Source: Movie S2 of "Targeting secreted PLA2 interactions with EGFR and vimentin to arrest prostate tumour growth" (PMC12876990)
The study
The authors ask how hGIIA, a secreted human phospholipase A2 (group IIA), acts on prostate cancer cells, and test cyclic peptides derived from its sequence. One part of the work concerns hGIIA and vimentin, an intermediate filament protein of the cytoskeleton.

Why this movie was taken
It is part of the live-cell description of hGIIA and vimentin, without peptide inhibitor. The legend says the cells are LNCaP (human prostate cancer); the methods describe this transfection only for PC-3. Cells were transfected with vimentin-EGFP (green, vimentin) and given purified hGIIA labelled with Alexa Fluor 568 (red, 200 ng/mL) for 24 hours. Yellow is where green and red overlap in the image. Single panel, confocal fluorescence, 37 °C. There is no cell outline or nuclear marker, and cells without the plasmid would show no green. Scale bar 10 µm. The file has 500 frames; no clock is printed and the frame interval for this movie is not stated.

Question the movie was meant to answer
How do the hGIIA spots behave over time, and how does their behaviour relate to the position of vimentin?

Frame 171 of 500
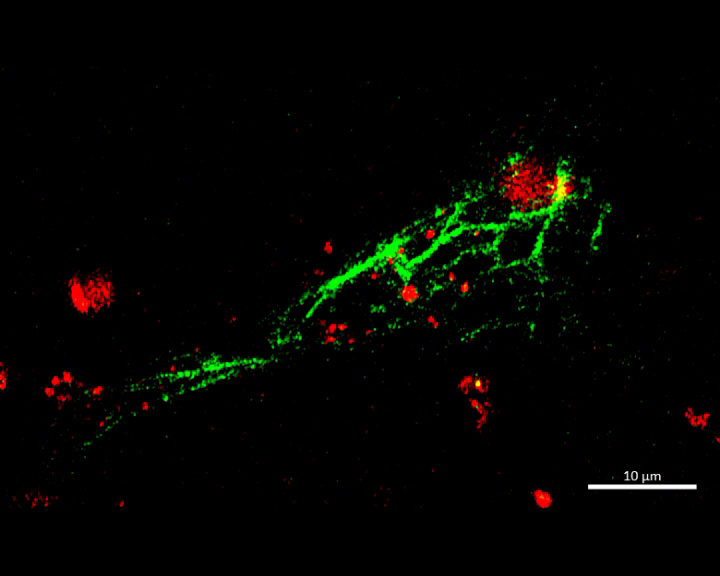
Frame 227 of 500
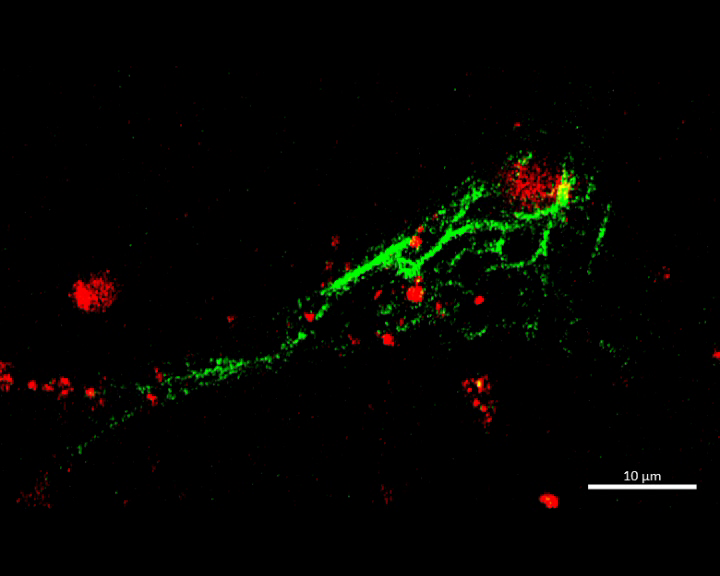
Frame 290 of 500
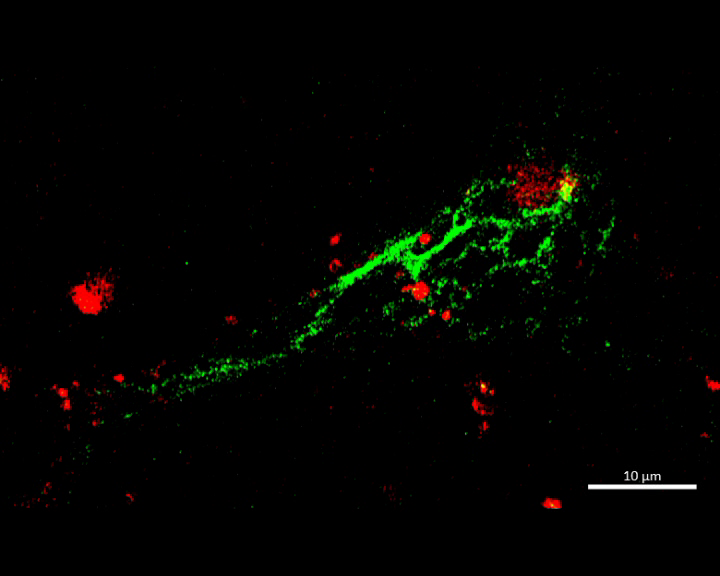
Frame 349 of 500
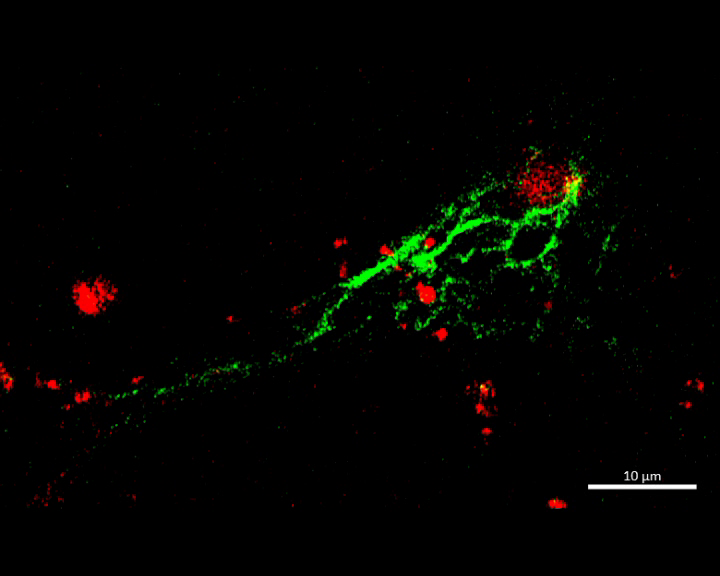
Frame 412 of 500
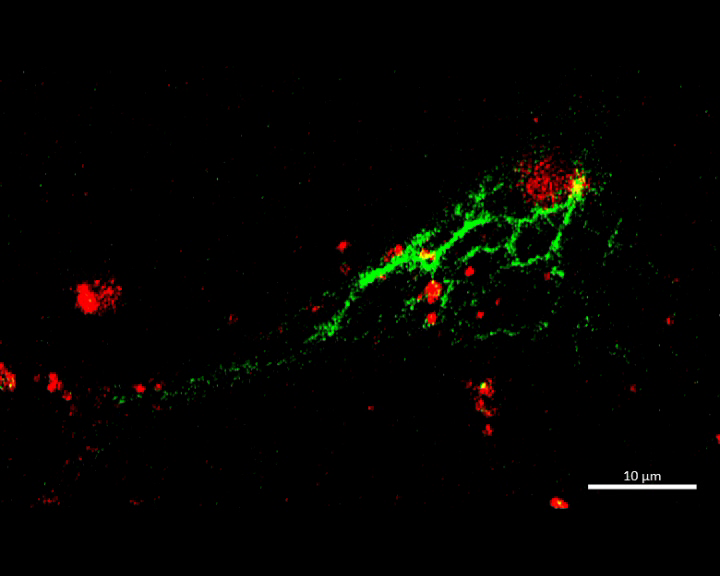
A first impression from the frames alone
A roughly 1 µm hGIIA spot is carried with the network for about 250 frames, then released. Seen: a spot resembling one individual sits by the upper branch from about 143, steps about 1.5 µm to the bundle's free end by 227, and stays within about 1.5 µm of it to about 400. From 227 to 400 it shifts about 1.4 µm, nearly the same as the large round spot (about 1.5 µm), while other carriers run past. It then overlaps the junction (412-442) and backs out (457-470). The summary gave waits of only 12-55 frames for small spots and treated lasting retention as limited to the large spot and patch. Inference: this is a third, intermediate state of long but reversible retention at a filament end. It gives the best within-movie test of a releasable vimentin tether. Identity between sampled frames is not certain, and a microtubule end or ER contact near the fork could hold it equally well.

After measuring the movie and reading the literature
One vesicle lingers at vimentin fork, then crosses
In one cell, one enzyme-filled vesicle about 1 µm wide stayed for roughly 300 frames beside a vimentin fork and then crossed to the other side, but it did not move with the filaments and other vesicles stayed as long away from them, so no tether is shown.

Two tests that the claim needs came out against it: the vesicle does not move with the fork, and long stays are not closer to vimentin than short ones. Tests of cause (vimentin removal, tubulin or ER label, height) cannot be run on this movie.

What is seen is one vesicle in one cell. Frame-by-frame tracking keeps the same object from frame 143 to 500, with no step above 4.7 pixels, and dense frame sheets show no replacement. It is about 1 µm wide. It sits by the upper branch, hops about 1.2 µm to the end of the thick bundle around frame 220 and stays there until about 400, its centre 0.4 µm from the bright filament edge. From about 404 it overlaps the junction and emerges on the opposite side, 3.8 µm away by frame 470. It appears to cross the fork and does not back out, though passing above or below cannot be told apart.

The claim that it is carried fails. Equal net distances for this vesicle and the large spot (1.40 and 1.41 µm) hide different directions: the fork moved right and up, the vesicle right and down, shifting 0.56 and 1.1 µm relative to the fork. Its short-term steps do not follow the fork (-0.44/0.03), while a neighbouring bundle's do (0.51/0.33).

Nor is the long stay specific to filaments. Of 109 stays, 9 last 150 frames or more, and these are no nearer vimentin than the rest (P = 0.42), although the 9 include repeats and the test is weak. One spot about 3 µm from bright vimentin persists for all 500 frames.

The likeliest reading is local confinement, perhaps by the filaments around it. This is weakly supported: enclosure by filament equals random points in frames 222-300 and is only suggestively high in 301-395. S1 leans the same way. An unlabelled microtubule or ER contact is almost as likely, and the paper's knockout and c2 results do not favour vimentin as a simple brake. A slack tether is possible but unsupported.

The legend already describes docking and stationary vesicles, the text a vimentin cage, and Fig. 8 draws a vesicle among filaments. The nearest outside result is PMC7650580, caveolin-1 vesicles entering and leaving vimentin within seconds. What remains new is one longer, well-tracked example without clock, replicate or perturbation.

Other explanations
1. Hold by something unlabelled (microtubule, ER contact) or a vesicle without active motors, with vimentin incidental: about 40%. For: persistence away from bright vimentin and the negative randomisation; 0 of 57 repeated samples of other spots at 0.3-0.8 µm last 150 frames; in the paper vimentin knockout lowers DU145 vesicle displacement and c2, which blocks binding, nearly stops movement, neither expected if vimentin were the main brake. Against: the stay coincides with the fork, and S1 leans towards vimentin. Tubulin and ER are not labelled.
2. Releasable vimentin tether at a bundle end (the reader's reading): about 10%. For: hGIIA binds vimentin coil 2 in vitro; the spot touches the mask edge. Against: no co-motion, opposite displacement in y. A long slack link is not excluded. hGIIA inside a vesicle would not face cytosolic vimentin (inference).
3. Different vesicles replacing one another: about 3%; against it, checks.
4. Crossing at 404-450 is only overlap at different heights: cannot be excluded, no z information.

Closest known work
Nearest: PMC7650580 (opened, passages). Live vimentin-GFP with Cav-1-mCherry; vesicles run into the vimentin network, deform it and retreat within seconds, and vimentin restrains them. Same: a vesicle held for a time at vimentin and then free. Differs: seconds against hundreds of frames, other cells and cargo, no stay at a bundle end in the passages read. What is left as new: one long, tracked stay of an hGIIA vesicle at a fork, followed by crossing.
PMC10505911 (opened, passages): vimentin anchors perinuclear ER and endolysosomes through RNF26. Same: retention; differs: through ER, population level.
PMC12237251 (opened, passages): lysosomes are first pulled with displaced vimentin, then quickly dissociate. Same: weak reversible coupling; differs: forced displacement.
PMC13222947 (opened, passages): same group, restates slower vimentin-bound vesicles; no such event found.
PMC3423045 and PMC8316374: abstract openings only.

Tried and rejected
Tests against my own first reading: filament enclosure of the target was no higher than at matched random points in 143-218, 222-300 and 451-500 (30%, 51% and 51% of random points reach it) and only suggestive in 301-395 (12%); long stays were not nearer vimentin (P = 0.42). I therefore lowered the cage reading from 55% to 45%.
Limits: the 9 long stays are not 9 independent objects, so that test has little power; the region includes spots that may lie outside this cell, one of them static and dim at (230,318). Binned dwell fractions in checks sample the same objects repeatedly.
Discarded: a small-patch five-frame fork tracker that diverged by over 100 px, replaced by the ten-frame version with an injected-shift control; a first script that ran out of memory; the automatic linker, which broke the target track.
Display saturation prevents reading vesicle content or proving fusion. Bundle ends were not segmented, so the test used distance to bright vimentin. Not possible here: z position, tubulin or ER label, vimentin removal, real time.

